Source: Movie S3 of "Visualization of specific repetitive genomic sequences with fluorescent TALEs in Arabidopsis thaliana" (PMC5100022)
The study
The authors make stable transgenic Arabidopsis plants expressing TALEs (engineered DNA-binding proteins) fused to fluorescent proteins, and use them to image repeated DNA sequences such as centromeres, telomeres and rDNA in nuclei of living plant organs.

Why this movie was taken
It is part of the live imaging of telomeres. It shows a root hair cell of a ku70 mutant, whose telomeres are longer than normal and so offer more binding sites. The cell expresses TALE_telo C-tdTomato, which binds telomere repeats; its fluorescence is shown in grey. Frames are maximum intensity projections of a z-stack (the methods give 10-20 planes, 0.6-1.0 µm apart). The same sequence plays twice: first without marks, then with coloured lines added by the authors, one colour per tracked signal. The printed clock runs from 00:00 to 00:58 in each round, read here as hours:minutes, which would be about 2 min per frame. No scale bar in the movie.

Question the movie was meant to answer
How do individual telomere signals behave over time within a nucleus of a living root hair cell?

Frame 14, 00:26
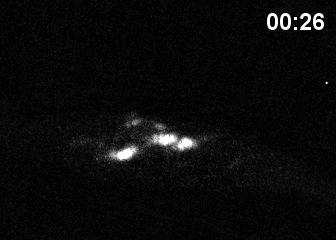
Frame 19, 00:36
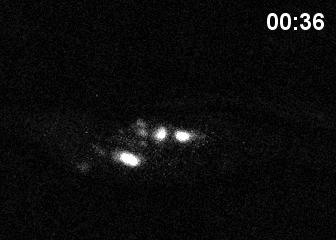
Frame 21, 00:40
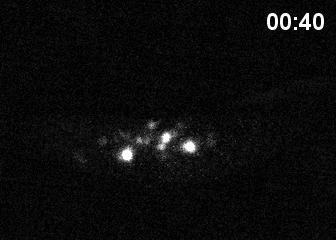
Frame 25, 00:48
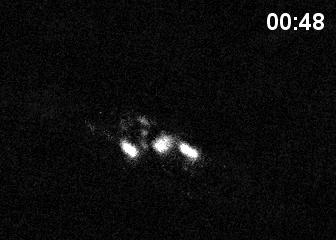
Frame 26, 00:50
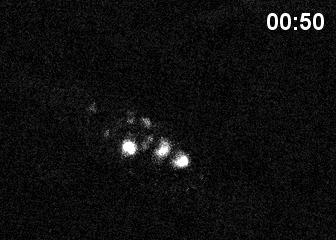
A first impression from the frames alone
Bright telomeres swing and return inside an outline that hardly turns. Seen: the line through the outer bright foci tilts to an extreme at 00:36 and swings back by 00:40 while the faint outline keeps nearly the same axis. At 00:42-00:44 the mismatch reverses, because the outline and end telomeres turn more than the bright foci. Inference: the nucleus may roll about its long axis, or the interior chromatin may slip or flex relative to the envelope. Slippage would mean that force on the envelope is passed only partly and late to the central chromatin. The faint outline and streaked foci at 00:36-00:38 limit confidence.

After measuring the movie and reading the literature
Telomere swing fits a turning nucleus, slip unproven
In one root hair nucleus a row of bright telomere spots tips by about 10 degrees and tips back within a few minutes, but the tip peaks in motion-smeared pictures, the outline is too faint to be sure it stayed still, and turning and rolling of the whole nucleus describes it about as well as chromatin slipping inside would.

The first reader saw bright telomeres swing inside an outline that hardly turned, and proposed that the nucleus rolls or that interior chromatin slips against the envelope. What would decide this, a z-stack, an envelope marker, or a sharp frame at 00:36, is not available. All that follows is one nucleus, one swing, one reverse mismatch.

The swing is real in the pixels. The line through the outer bright foci goes from -12.7 degrees at 00:34 to -22.5 at 00:36 and -7.1 at 00:40. But 00:36 and 00:38 are strongly smeared, and each picture projects a stack taken over time, so movement during the stack can displace foci of different depth. There is no sharp frame between 00:34 and 00:40, so this cannot be separated. Smear does not predict tilt over the whole movie, which counts against smear alone.

The still outline is less secure. It looks flat when measured as a filled region that includes the foci. With foci masked, it turns about 5 degrees with them at 00:36, then does not clearly return; the same measure under-read known rotations. End telomeres tip and return, and faint foci turn 6 degrees where bright ones turn 11.

Can one rigid 3D rotation describe everything? Eight foci over eight frames fit to 1.66 pixels, and 00:36 is no worse than clean frames. Tying the long axis to the measured outline, which tests the nucleus against its envelope and leaves mainly roll, costs little: 1.69 against 1.67 pixels. Against this, the penalty rises, one focus must lie near the nuclear edge in depth, and frames 17, 20 and 22 have errors as large as an injected 10 degree slip produces. The reverse mismatch is not cleanly solved: frame 24 fits, frame 23 is worse than all eight held-out controls, and frame 26 fails. Bright foci turn 9 degrees there while the outline turns 13-18.

Over the hour, foci and outline turn together (r = 0.93 over 30 frames) without clear delay. I therefore favour whole-nucleus turning, at about even odds, with stack motion, slip and bending as live rivals.

The paper draws outline and tracks in Fig. 3D but reports only differing mobility and clustering. PMC5599988 already treats nuclear rotation as something to remove before measuring telomere motion. What is left is one brief tilt in a root hair nucleus, its cause untested. A practical inference: rotation may contribute to the different mobilities seen in projection.

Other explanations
1. Stack-motion skew alone for the 00:36 extreme (0.2). For: f19 and f20 strongly smeared. Against: smear axes differ in f19 and f20, yet both tilts deviate the same way (f20 foci merged, so weak); fitted skew axis 56 deg does not match smear axis 4-17 deg in f19, though that fit is poorly constrained; smear does not predict residual tilt over 30 frames (rho 0.12, p 0.52). It does not explain f22-24.
2. Slip or flex of chromatin against the envelope (0.18). For: bright foci turn 11 deg, faint 6, in f19; bright foci lag the outline in f22-24, little smeared; f23 and f26 fit a rigid body poorly. Against: f19 itself needs no slip among foci; end foci follow; no consistent lag. A fit to foci alone cannot detect all foci slipping together against the envelope; only the outline-tied fit addresses that, using an outline measure that under-reads rotation.
3. Nuclear bending, ends turning more than the middle (0.12). For: curved outline in early frames, end foci turn more in f22-24. Not tested separately.
4. Repeated frames or padding: not seen; image edges show no padding in the 11 frames checked. The foci stay centred while the hair-wall line moves, so translation may have been removed (inference).

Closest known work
Nearest: PMC5599988 (opened), live telomeres in N. benthamiana leaf nuclei. Same: telomere points moving with whole-nucleus translation and rotation, removed by 3D rigid registration; inter-telomere distances then changed by up to 2 um. Differs: true 3D, other species and cell type; no comparison of swing with outline in the passages read. What is left as new here: one brief tilt-and-return in an Arabidopsis root hair nucleus, cause untested.
PMC13200780 (opened): WIT-WIP-SUN with myosin XI-i is required for elongated shape and movement of root hair nuclei; no telomere tracking in passages read.
PMC3982112 (opened): review of plant nuclear movement, root hairs included; no slip in passages read.
PMC8222917 (opened): review of nuclear shape; envelope and nucleoplasm labels can disagree (kaku1 mutant), so diffuse light is not a sure envelope marker.
PMC4490570 (abstract opening only): chromatin tethering to the envelope stiffens nuclei in a lamin-free system.

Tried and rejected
Colour-based recovery of the authors' tracks gave only the yellow track usefully. Rigid-plus-skew fitted better (1.31 px) but with large, implausible rotations and skew axes that did not match smear. Planar (rank-2) model 2.19 px. Smear against residual tilt: null. Lag test: no clear lag. Withdrawn after checking: that clean frames 'show no swing' (none exists between 00:34 and 00:40), that the rigid fit excludes a 10 deg slip in every frame, and that the reverse mismatch fits well. The foci-masked outline measure failed its own control in part. Searches returned no direct report of chromatin slip in a plant nucleus; the search covers titles and abstracts only.

